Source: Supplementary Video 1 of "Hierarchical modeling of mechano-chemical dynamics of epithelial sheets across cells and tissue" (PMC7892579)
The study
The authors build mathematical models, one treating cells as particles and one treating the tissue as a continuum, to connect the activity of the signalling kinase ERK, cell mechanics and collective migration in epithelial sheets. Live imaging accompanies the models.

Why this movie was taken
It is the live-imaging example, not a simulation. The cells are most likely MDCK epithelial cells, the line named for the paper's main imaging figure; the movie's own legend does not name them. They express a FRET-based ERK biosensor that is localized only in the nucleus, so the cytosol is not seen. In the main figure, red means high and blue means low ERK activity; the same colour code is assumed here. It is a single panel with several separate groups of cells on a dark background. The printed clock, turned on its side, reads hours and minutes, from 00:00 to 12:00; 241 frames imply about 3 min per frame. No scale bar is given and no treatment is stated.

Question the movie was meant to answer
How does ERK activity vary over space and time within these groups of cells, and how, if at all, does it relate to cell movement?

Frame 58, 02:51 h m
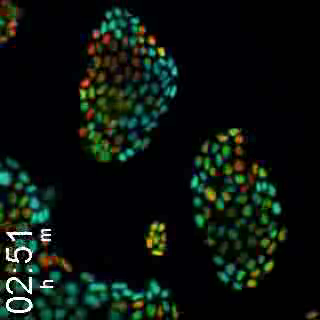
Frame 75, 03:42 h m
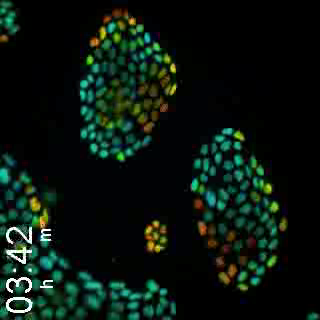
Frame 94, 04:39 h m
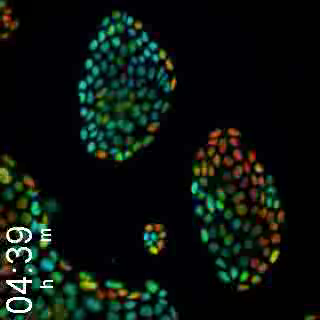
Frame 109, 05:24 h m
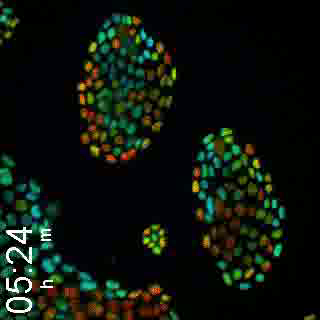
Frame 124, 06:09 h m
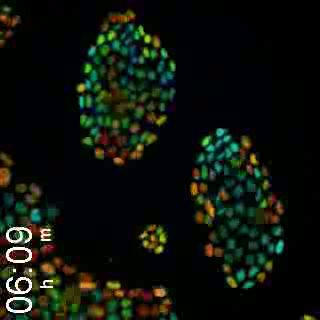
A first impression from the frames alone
Successive tip-rounding waves start from the same place while cells drift through it. Seen in frames: this shoulder is active ahead of the tip around 02:51-03:03, 05:48, 07:12, 08:54 and 10:24-10:33, and activity then moves to or around the tip in most cases. Nuclei on this flank keep circulating away from the tip, so later waves appear to arise in partly different cells at the same tissue position. Inference: the launch site may be set by island shape, for example margin curvature, tension or ligand retention, rather than by a pacemaker cell. The notes describe start sites as varied and do not test this recurrence.

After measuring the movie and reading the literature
Shoulder is a waypoint of a rotating wave
In one cell island, five of six ERK signalling waves that seemed to start at the upper-left shoulder had already been travelling up the flank below it, as part of a clockwise rotation that the paper itself reports.

First, the limits. This is one movie with two measured islands and no perturbation, so mechanism is untested. The first reader's decisive test, comparing origins in laboratory and cell-rotating coordinates, could not be run because only one of six shoulder events looked local. Colour is refreshed by the codec every 12 frames, so single onset times are uncertain by several frames.

The first reader saw the upper-left shoulder of the largest island become active before the tip repeatedly while nuclei drifted through it, and proposed a launch site set by island shape. The recurrence is real: five of six shoulder rises clearly precede the tip, and the sixth is unresolved. The drift is real: rim nuclei move counter-clockwise.

The launch is not supported. The rim kymograph shows clockwise bands present lower on the left flank before they reach the shoulder. Tracing onsets back, five of six shoulder events came from lower on the flank, none from the tip side, and one had no earlier neighbour. Shuffled data reach five of six with probability 0.017, time reversal flips the direction, and a planted shoulder pacemaker is placed correctly. By eye, nuclei light in order up the flank at frames 40-60, and one wave can be followed from the right side through the bottom and lower left to the flank at frames 73-112. Isolated foci are no commoner at the shoulder than chance.

Some measurements weaken this. If only adjacent 10-degree sectors may be linked, just two to four of six events trace from below, depending on sector. In the whole big-island rim 92 of 228 onsets look local. A flank cell near 270 degrees and a shoulder cell lit ahead of the front, and the event at frames 203-205 may be a local restart. Several traces end on the mid-flank, so a restart zone there is not excluded. Interior cells show no clear direction.

The simplest account is a rotating ERK wave seen just upstream of the tip. The paper reports that rotation: Supplementary figure 1 shows this island, including one of these passages, with clockwise ERK and counter-clockwise cells, and the movie legend says the same. The passages I read do not discuss origins. Related papers describe relayed MDCK ERK waves, rotating clusters and self-sustained waves in models. What is left as new is a negative result: in this island, the shoulder is most likely a waypoint.

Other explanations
1. Shape-fixed launch site at the shoulder. FOR: recurrence in laboratory position; 1 of 6 local events (f203), and 2-4 of 6 local when strict adjacency is required. AGAINST: 5 of 6 arrive from below, which the same code does not report for a planted pacemaker; foci at chance. About 5%.
2. Preferred restart zone on the left flank, 230-270 deg. FOR: terminal points at f5, f42, f104, f133, f163; a cell near 270 deg lit ahead of the front. AGAINST: bottom cells were active just before in three waves (f36-42, f88-102, f122-130); f5 is limited by the start of the movie. Not excluded. About 7%.
3. Pacemaker cell carried with the tissue. AGAINST: no repeated local source to assign to a cell. The laboratory-versus-rotating-frame test could not be run with one local event. About 1%.
4. Codec artefact making the pattern. FOR: steps every 12 frames. AGAINST: direction survives on refresh frames; Supplementary figure 1 shows it. About 2%.

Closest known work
PMC7892579 (source; passages, figures 1 and 5, supplementary figure 1 opened) is the nearest: same island, same clockwise wave, opposite cell rotation. Left over here: only the origin test, which is negative.
PMC8548211 (passages opened): MDCK ERK waves from leader to follower cells via EGFR ligands, random directions far from leaders; sheets, not islands.
PMC9943890 (passages opened): T84 clusters rotate persistently, depending on size and shape; no ERK passage returned.
PMC12395394 (passages opened): model of excitable tissue with self-sustained waves and spirals; no shape-fixed source in the passages read.
PMC4337632 (abstract only): ERK bursts and wound waves in mouse skin.

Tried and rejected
Isolated-focus detection gave sporadic shoulder foci but no enrichment. Origin scatter in laboratory versus cell-rotating coordinates, the first reader's test, could not be run with one local shoulder event. Interior sectors gave no clear direction (0.62, shuffled 95th percentile 0.64). Strict-adjacency backtracing gave weaker support, 2-4 of 6. Looser linking that joined f141-203 onsets back to f78 skips across waves and was not used.

